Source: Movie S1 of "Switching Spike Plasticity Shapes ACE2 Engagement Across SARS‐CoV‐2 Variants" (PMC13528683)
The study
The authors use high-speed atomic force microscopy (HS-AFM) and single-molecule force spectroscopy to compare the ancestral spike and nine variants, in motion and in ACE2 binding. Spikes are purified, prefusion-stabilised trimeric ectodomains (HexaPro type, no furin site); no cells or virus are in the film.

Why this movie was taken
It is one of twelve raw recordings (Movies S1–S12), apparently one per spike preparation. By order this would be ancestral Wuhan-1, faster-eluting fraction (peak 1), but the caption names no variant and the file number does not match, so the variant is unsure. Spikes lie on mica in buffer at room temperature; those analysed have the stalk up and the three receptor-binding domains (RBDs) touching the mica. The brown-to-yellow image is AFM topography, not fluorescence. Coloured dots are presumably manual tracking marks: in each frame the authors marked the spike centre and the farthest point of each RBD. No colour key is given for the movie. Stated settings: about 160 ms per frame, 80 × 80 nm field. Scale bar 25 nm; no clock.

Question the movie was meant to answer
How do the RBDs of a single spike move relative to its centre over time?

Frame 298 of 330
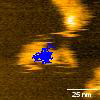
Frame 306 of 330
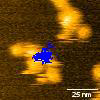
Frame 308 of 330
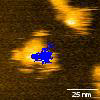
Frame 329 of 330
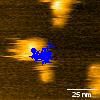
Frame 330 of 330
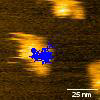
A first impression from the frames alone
Compact knobs stand still at the end of blurred necks, some mostly across the fast-scan axis and 27-30 nm out. Seen: the spike shows rounded knobs at frames 301, 306, 320 and 329. At 320 and 329 the knob is cleanly outlined over many scan lines, while the neck joining it to the core is broken into streaks. The frame 329 knob lies mostly along the slow-scan direction, about 27 nm from the tallest relief, and is drawn in to about 20 nm at frame 330. Established: streaks along the fast axis mean the object moved between scan lines. The prefusion head is only about 15 nm wide. Hydrogen-exchange work on stabilised spikes has described a splayed 'open trimer'. Inference: the knob is a folded domain pinned briefly to mica while its tether fluctuates. The reach seems too long for RBD hinging alone, so the NTD, more of S1 or a whole protomer may peel outward and return within seconds. Drag along the fast axis would not readily give this direction of reach.

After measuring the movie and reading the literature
Spike arms sometimes stretch far and pause
In one film, a single coronavirus spike lying on mica sometimes shows a rounded lobe that stays in nearly one place for up to about a second, sometimes with a blurred link to the core, and its reach falls inside the arm lengths the authors already published.

What cannot be tested comes first. These files hold display colours, not heights, with no labels, crosslinks or force series. Which domain forms the knob, and why it stops, stay inferred.

The spike lies on mica with flexible arms around a tall core. In the last 33 frames the arms are unmarked. A rounded knob was found by eye and fitted in 12 of these 33 frames, all in one spike. The cleanest are about 8 to 10 nm wide; 301, 306 and 329 are less round. One stays within about 2 pixels for five consecutive frames, 316 to 320, about 0.8 s. Another holds for two frames and then drifts.

The blurred neck is less regular than reported. In 304, 305, 329 and 330 the knob edge jumps 1 to 3 pixels between lines while the neck jumps 3 to 10. Frame 320 is weaker, and 317 shows no difference: 4 clear cases of 6 measured. The knob lies mostly across the fast axis clearly at 329. The five-frame knob lies mostly along that axis, so its direction cannot rule out drag.

At 0.8 nm per pixel the knob centre is 30 to 34 nm from the tallest relief in 316 to 320, 25 nm at 329 and 16 nm at 330. That is long, but within what the authors report. Detected marks earlier in this film reach 37 nm, with 57 of 265 at 27 nm or more. Table S6 gives a Wuhan-1 maximum of 39.36 nm, and the text gives 10 to 40 nm, wider than cryo-EM because of surface contact.

Some measurements go against calling it ordinary. Measured from the peak, this stretch reaches 27 nm in 17 of 28 frames, against 10 of 108 in Movie S2 and 0 of 38 in S12; overlay may inflate the first figure. The two S2 lobes that fitted lie only 17 nm out. The full pattern was not measured in any of the five other movies. A neighbouring aggregate nears the spike at 292 to 298, just as marking ends.

The best reading, about 65%, is that these are the arms the paper calls RBDs, at long reach and briefly held. The nearest opened paper, from the same group in 2022, already names chance RBD contacts with mica and a sideways pose with the stalk down. More of S1 moving with the RBD is plausible; a tilted stalk or a peeled protomer is not excluded. What is left over is a small detail of shape and timing in one spike. No figure of the paper could be opened, so even that could already be pictured there.

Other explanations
1. Stalk or foldon tilted onto the mica, the "sideways" pose of the 2022 paper: about 12%. For: another elongated protrusion is expected there, and RBD tracking has ended. Against: the foldon should be smaller than a 9-10 nm lobe (established size; tip broadening not modelled), and knobs appear on several sides (301, 306, 319).
2. Splayed protomer or whole S1 peeling outward and returning, as a separate claim: about 12%. For: an open trimer is known in solution, this stretch reaches further than S2, and knob distance falls 9 nm from 329 to 330. Against: no volume, no labels, and one return in one spike; 329 and 330 may not be the same knob.
3. Material gained from the neighbouring aggregate, or a contaminant: about 7%. For: near contact at 292-298. Against: no step in area (690-1220 units on the wrong 0.96 nm/px scale, 32 of 33 frames; frame 311 merges with the neighbour). No matching area before contact was measured because overlay hid it.
4. Tip drag or feedback lengthening the arm: about 4%. Round knobs span many lines, which argues against a pure streak, but force was not varied. The five-frame knob lies mostly along the fast axis, so the reader's direction argument against drag fails for it.

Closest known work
Nearest opened: PMC9789309 (Zhu 2022, read by passages). Same lab and method, arc-like RBD motion, 10-20 nm extension, sideways pose with stalk on mica, stochastic RBD-mica contacts named, RBD opening broader than cryo-EM. Left over: a longer reach (given by the source paper) and the pause with a streaked neck, measured here in 4 of 6 frames of one spike.
PMC13528683 (source, opened): extension up to 39 nm; no pinned knob described in the text.
PMC10543594 (abstract only): two trimer species of spike ectodomains by SEC; bulk.
PMC10573103 (abstract only): open and closed forms by ultracentrifugation; bulk.
PMC7883093 (abstract only): HS-AFM of S1 on oxide surfaces; not a trimer.
Costello et al., cited by the source for the open trimer, was not found or opened.

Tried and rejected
Scale bar as 26 px (0.96 nm/px): wrong threshold (corrected by 24, 25, 30). S2 fit at 471 failed and at 611 was meaningless. Frame 299 fit gave a 5.4 nm fast width and was not used. Neck-minimum column of a check unusable because of overlay and holes on the path. Folders other1 and other8 were not opened this session and not viewable. Marker extraction needed dots outside old trails, which inflates its upper tail. Not run: knob volume (colours uncalibrated), streak measure in other movies, simulated AFM, force series; all 40 calls are used.

